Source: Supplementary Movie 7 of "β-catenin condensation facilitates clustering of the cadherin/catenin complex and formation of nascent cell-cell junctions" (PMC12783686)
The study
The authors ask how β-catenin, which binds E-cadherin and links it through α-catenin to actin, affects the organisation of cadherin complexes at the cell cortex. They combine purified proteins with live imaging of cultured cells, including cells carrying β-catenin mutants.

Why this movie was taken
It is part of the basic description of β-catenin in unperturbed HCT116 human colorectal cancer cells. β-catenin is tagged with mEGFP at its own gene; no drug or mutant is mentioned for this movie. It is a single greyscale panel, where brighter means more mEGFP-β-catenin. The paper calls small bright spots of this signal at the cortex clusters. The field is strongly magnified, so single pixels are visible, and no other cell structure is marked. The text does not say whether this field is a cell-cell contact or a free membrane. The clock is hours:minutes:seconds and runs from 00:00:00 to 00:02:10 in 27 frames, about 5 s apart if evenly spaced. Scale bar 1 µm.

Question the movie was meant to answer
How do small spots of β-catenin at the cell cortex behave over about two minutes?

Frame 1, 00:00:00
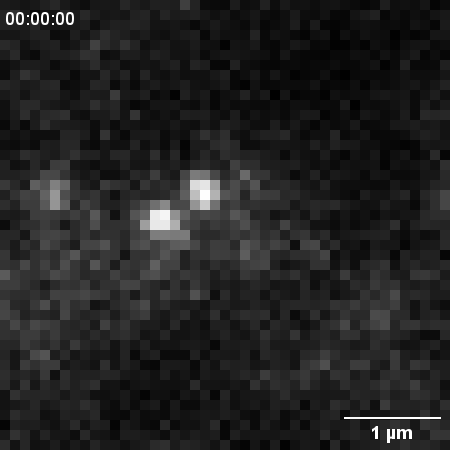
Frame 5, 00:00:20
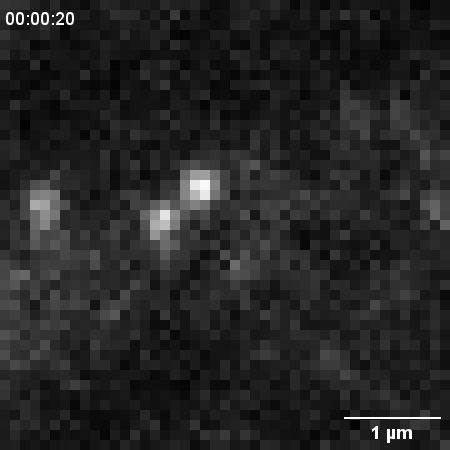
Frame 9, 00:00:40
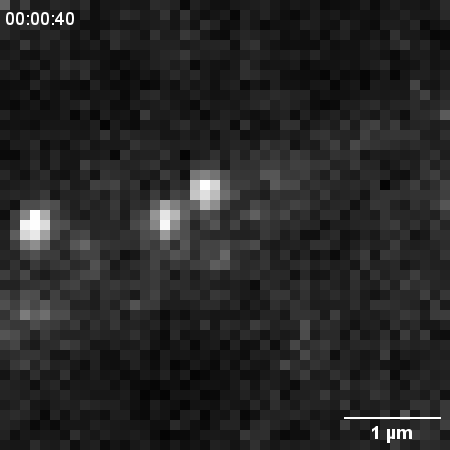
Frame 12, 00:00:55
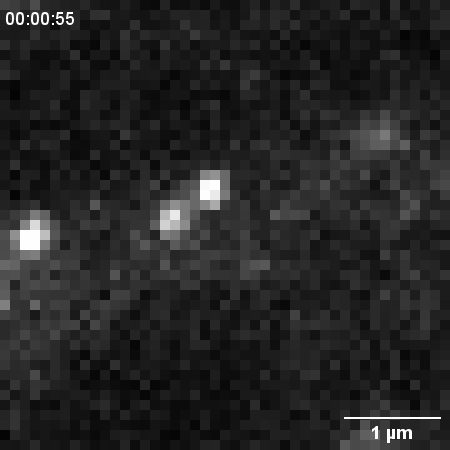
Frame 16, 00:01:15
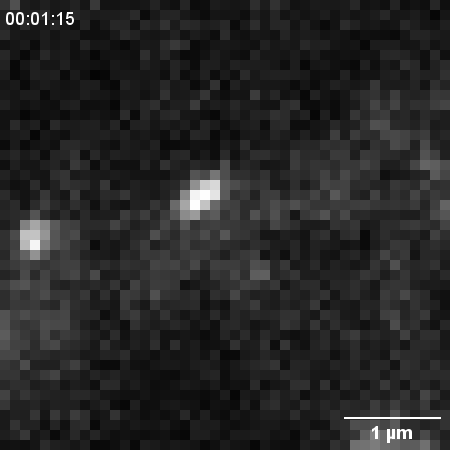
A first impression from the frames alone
A cluster appears to run a full cycle: growth while drifting, plateau, then decline and loosening. Frames: it starts dim, brightens strongly by 40 s with no visible bright donor while moving along a nearly straight path, plateaus to about 70 s, stops drifting as its signal begins to fall around 75 s, and is a broad patch or streak by 120–130 s. Inference: complexes may be recruited from the dispersed pool, held, then released, with the changes in motion and content linked through actin anchorage. A cluster moving through the focal plane could produce much of this brightness curve.

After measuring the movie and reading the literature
A junction spot brightens, stops, fades and blurs
In one movie, one small β-catenin spot out of three roughly doubles in brightness while drifting about half a micrometre, then stops and fades over the next minute, but the images cannot tell whether protein was gained and lost or the spot moved through focus.

One of the three bright clusters in this field does what the first reader described. Its signal above local background averages 1031 in the first 20 s, 2046 between 40 and 70 s, and 890 in the last three frames; an empty aperture fluctuates by 84. Meanwhile it travels 0.54 µm on a fairly straight path at about 9 nm/s, while the pair beside it moves at about 2 nm/s the opposite way. The pair does not brighten with it. A few clipped pixels make the plateau look flatter than it was.

Some details fail. Drift ends at 55-60 s. A step down is visible at 75 s, but fits place the start of decline anywhere from 40 s, so whether motion or loss comes first is unknown. Speed and brightness are uncorrelated. The proposed link to actin anchorage has no support, and actin was not imaged. Loosening is clear only in the last three frames.

What was seen is brightness and position. Whether protein was gained and lost is untested: that needs a z-stack over time, which this file lacks. Two indirect tests lean mildly against focus. The spot is not broader when dim, though single-frame widths are noisy, and only about 12% of 97 spots in the paper's z-stack fall to 45% within 0.6 µm. Other signs favour moving membrane: a diffuse patch rises beneath the spot, and nothing says this movie is a projection. In Movie 10, two spots fade together and one later reappears in place. One of those spots also doubled before fading, without drifting, which either reading could explain. The full sequence appeared in none of six unbleached clusters in Movies 9 and 10.

I put membrane or focal movement at about 45%, real change at 35%, a vesicle at 10%, and other causes at 10%. None is shown.

The paper uses the movie only for coalescence. Fig. S2C shows the same field, calls it a cell-cell contact and appears to begin near 55 s, so the growth is not shown; the outlier fades without comment. The authors report immobile clusters at contacts, and at free membrane 17 s recovery with 26% mobile. A real doubling and halving at a contact would sit awkwardly with that. But local turnover of cadherin clusters is already established, and the most relevant study could not be opened. What is left is one unreplicated, ambiguous example of a known kind of behaviour.

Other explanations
1) Real gain and loss of β-catenin complexes, about 35%. Tests needed and not possible here: volume imaging, FRAP during growth. FOR: near-constant averaged width; local to one cluster; no donor; Movie 10 spot B also doubled and faded in what is probably a 2 µm maximum projection; free-membrane FRAP t1/2 17 s shows exchange on this timescale. AGAINST: mobile fraction there is only 26%; the legend calls this field a cell-cell contact, where the paper finds clusters immobile; 2 of 2 Movie 9 clusters only fluctuate and decline slowly. 2) Vesicle or endocytic structure, about 10%; untested, no marker. FOR: compact, drifts alone. AGAINST: 9 nm/s is slow for vesicle transport (established knowledge). 3) Other artefacts (bleaching, stage drift, display scaling, repeated frames) and unlisted causes, about 10% together. Field median rises 31 to 37 and no field-wide change matches; but outlier flux correlates weakly with pair peak brightness (rho 0.46, p 0.016), and pair-region signal falls 6662 to 3620, so bleaching may add to the late fall. 4) Actin anchorage linking motion and content: no support. Actin is not imaged, speed and flux do not correlate, and the order of events is unresolved.

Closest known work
Nearest opened: PMC12783686 (source): same field in S2C; it reports coalescence and FRAP exchange, not this cluster's rise and fall. Next, PMC12669973 (review, passages opened): E-cadherin clusters are maintained by constant turnover, with rates varying about tenfold along the cell periphery (100-1000 s) and actomyosin/α-catenin supporting cluster formation (citing Hong 2013, de Beco 2015). Same: local turnover; differs: no single β-catenin cluster followed in the passages read. PMC9299298 (simulation, passages opened): cluster lifetime increases with size; a model. Not opened: PMC3613698, Hong 2013, 'Binding to F-actin guides cadherin cluster assembly, stability, and movement' (tried, not in the collection), and PMC2840517, Hong 2010, 'Spontaneous assembly and active disassembly balance adherens junction homeostasis' (title only); these may already report the behaviour. PMC10024700 (abstract only): phase-separation-like clustering of cadherin-23. Left as new: at most one brightness-and-position time course of one endogenous β-catenin cluster.

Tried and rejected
Field-wide focus or brightness change (no match in field median, dark background or pair-region flux, rho 0.13; but rho 0.46 with pair peak brightness). Stage drift (pair drifts slowly the other way). Repeated frames (none: no two frames gave the same statistics). Speed-content coupling (null). My earlier claim that drift ends 15-20 s before the fall is withdrawn: piecewise flux fits put the start of decline anywhere from 40 s. Deciding content versus focus with the Movie 4 stack: not decisive, because peak selection, 0.4% saturated pixels and membrane extended in z bias the profile. Free-Gaussian volumes for frames 25-27 discarded, since the fit absorbed the diffuse patch.

